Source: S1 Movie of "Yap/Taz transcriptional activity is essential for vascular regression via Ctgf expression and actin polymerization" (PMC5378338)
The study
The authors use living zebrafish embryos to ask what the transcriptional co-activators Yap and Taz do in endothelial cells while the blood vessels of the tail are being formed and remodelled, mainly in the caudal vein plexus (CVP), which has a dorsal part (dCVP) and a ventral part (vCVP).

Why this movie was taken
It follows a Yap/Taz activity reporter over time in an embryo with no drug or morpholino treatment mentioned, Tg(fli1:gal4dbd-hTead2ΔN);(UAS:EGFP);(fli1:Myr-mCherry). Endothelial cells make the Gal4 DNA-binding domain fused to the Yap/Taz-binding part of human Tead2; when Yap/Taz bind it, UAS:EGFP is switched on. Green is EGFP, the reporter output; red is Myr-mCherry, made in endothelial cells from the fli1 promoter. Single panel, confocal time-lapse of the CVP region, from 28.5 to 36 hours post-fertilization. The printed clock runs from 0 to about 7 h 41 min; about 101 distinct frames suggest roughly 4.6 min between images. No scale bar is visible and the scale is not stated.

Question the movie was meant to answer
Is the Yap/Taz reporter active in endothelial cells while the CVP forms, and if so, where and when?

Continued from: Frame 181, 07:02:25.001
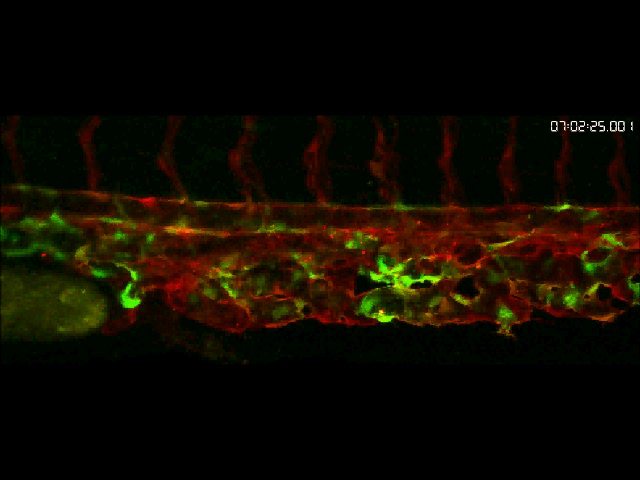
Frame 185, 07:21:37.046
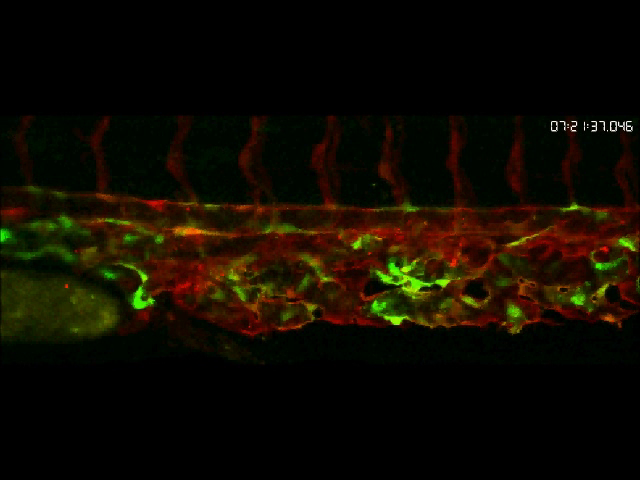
Endothelial cells with reporter output are still extending and withdrawing processes in a plexus whose layout is largely set. Beside the yolk extension, the lower EGFP-positive body has pushed a short, ragged process tail-ward, partly enclosing a small dim space next to a Myr-mCherry strand. It may be contacting that neighbour or wrapping a vessel edge. The neck below the upper arm is slightly brighter but still much dimmer than either end, so one cell with a thin neck or two touching cells both remain possible.

The brightest reporter-positive body has divided its dorsal arms into several short lobes, and the slit beneath it is narrower but still open, probably as bordering cells spread. In the ventral segment below, EGFP has changed from a curved outline into a patch and a pointed body on the margin. This suggests redistribution, and weakens the wall-flattening I inferred there.

In the tail-ward dorsal plexus, the oblique EGFP-positive strand has lengthened again, so elongation continues there. Further tail-ward, the forked foot has shortened, so that probing was transient. Aortic EGFP persists at several sites.

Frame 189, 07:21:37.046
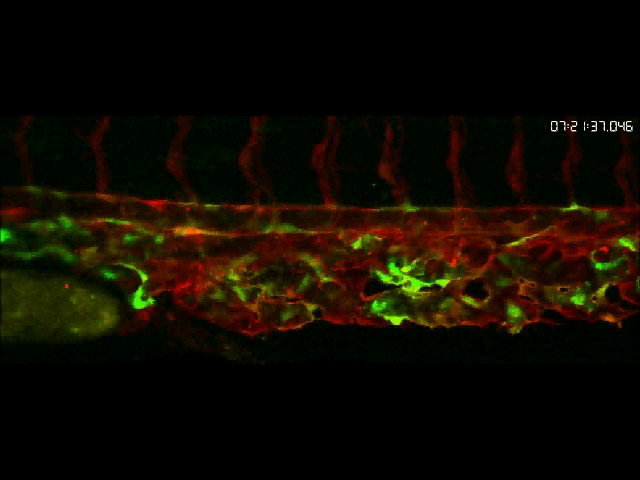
The endothelial cells have not moved on: the clock still reads 07:21:37 and every vessel, process and EGFP-positive cell is unchanged, so this is the same moment held on screen. It cannot show whether the plexus or its Yap/Taz activity has stabilised.

The held view does add a detail at about 36 hpf. On the aortic roof, the two brightest EGFP sites lie at the roots of intersegmental vessels, while the vessels above remain nearly EGFP-free. Other roots carry little EGFP, and weaker roof patches lie between roots, so the match may be chance. After more than seven hours, slow EGFP accumulation alone is a weak explanation for its absence from the vessels above. Low Yap/Taz activity in the intersegmental cells is plausible, but weak or mosaic transgene expression could look the same, particularly as their Myr-mCherry is also dimmer than in the plexus. The root cells may experience different tension or flow at the branch point, although neither is measured here.

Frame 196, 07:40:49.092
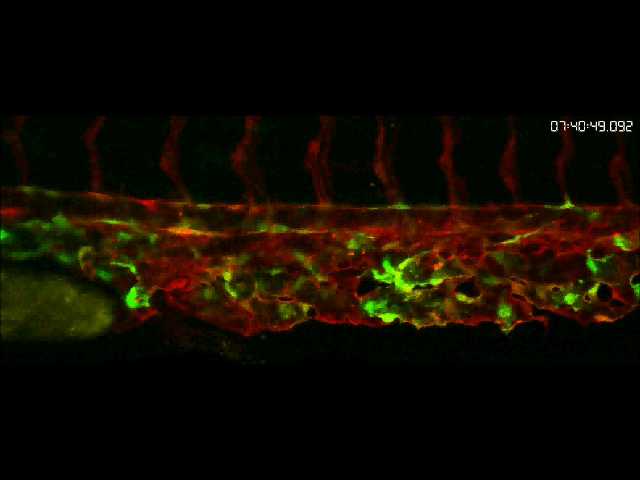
Reporter-positive endothelial cells are still fitting themselves around rounded spaces as the recording nears its end at about 36 hpf. The brightest reporter-positive body in the plexus, one cell or a small cluster, has merged its short dorsal lobes into a long arched arm that, with its floor arm, cups an oval space. Faint speckled EGFP across that space could be cytoplasm thinned over a vessel wall, although no lumen or flow is resolved. The slit beneath is a thin dark line. The triangular gap has shrunk further but persists, with EGFP along its ventral rim.

Beside the yolk extension, the lower body has drawn its ragged process into a rounded form around a small centre containing Myr-mCherry, and its link to the upper arm is fainter and mostly Myr-mCherry. That fits a boundary between two cells, though one cell with a thin neck is not excluded.

EGFP persists in the dCVP, vCVP and aortic wall, but hardly in intersegmental vessels, and on average it is now brighter ventrally than dorsally. Yap/Taz-dependent output therefore accompanies plexus formation, patchily and with a lag, while the role of Yap/Taz in these shape changes remains untested here.

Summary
Endothelial cells build the caudal vein plexus by sprouting ventrally, joining into loops around avascular gaps and reshaping the network. When Yap/Taz bind the Gal4-Tead2 fusion in the nucleus, EGFP is made; it matures slowly and persists, so it records activity over hours. The images are about 19 min apart, so faster steps are missed.

At 0 h (28.5 hpf), sprouts with fine processes lined the ventral front, and EGFP marked only scattered plexus cells and a group near the yolk extension. The front advanced by roughly half an aortic diameter, mostly in the first 1.6 h, and had stopped by about 3.5 h, when its outline had also become smoother. The triangular gap formed, opened, and closed lastingly from about 1 h; it grew until about 2.2 h and then shrank, while the first gap narrowed to a slit. Cell spreading or lumen widening could explain this; lumens and flow were not resolved. Ventral EGFP was rising by about 2 h, was convincing in individual cells at about 4.5 h, and continued to rise to the end. Reporter-positive cells stretched, compacted and extended processes, some transient, within a largely set layout.

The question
Yes, the reporter is active in endothelial cells while the CVP forms, but the movie answers only partly. Location is fairly clear: EGFP is in scattered cells at 0 h, and in dCVP, vCVP and aortic wall cells at 5 h 26 min, 6 h 43 min and 7 h 41 min, with little in intersegmental vessels. Outside the brightest group, mean EGFP rose roughly fourfold in the dorsal and tenfold in the ventral plexus, while ventral Myr-mCherry rose by less than a fifth and the yolk's glow dimmed by about a fifth. That argues against a general gain in detection or in endothelial signal.

Timing is less clear. Output was present by 28.5 hpf; the ventral part was about half as bright as the dorsal at 2.5 h and overtook it between about 4 and 7.5 h, depending on the boundary. Lag and persistence hide when Yap/Taz switched on or off. Mosaic expression, unmeasured fusion levels and the lack of a Yap/Taz-loss control here limit certainty.

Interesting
1. Most leading sprouts were EGFP-poor, and ventral EGFP rose most after the front had stopped and smoothed. Yap/Taz activity may rise after sprouting, perhaps with vessel stabilisation or flow; in other work, stopping the heartbeat lowers an endothelial Yap/Taz reporter (PMC6033906). Confidence is low to moderate because of the lag; a destabilised fluorescent reporter or live imaging of nuclear Yap/Taz could separate the timing.

2. By the end, the two brightest aortic-roof sites lay at roots of intersegmental vessels, while the vessels above stayed mostly negative. Branch-point tension or flow may activate Yap/Taz locally. Confidence is low, because other roots were dim and weaker patches lay between roots; measure fusion-protein levels, use a constitutive Gal4 control, and stop blood flow.

3. Strongly reporter-positive cells repeatedly changed shape, one near the tail tip extended and then shortened a forked ventral foot, and a dorsal plexus strand lengthened late. Yap/Taz activity may accompany, or promote, dynamic remodelling. Confidence is low because bright cells are easier to follow and the brightest body may be several cells; track positive and negative cells with uniform cytoplasmic labelling, then delete Yap/Taz mosaically.

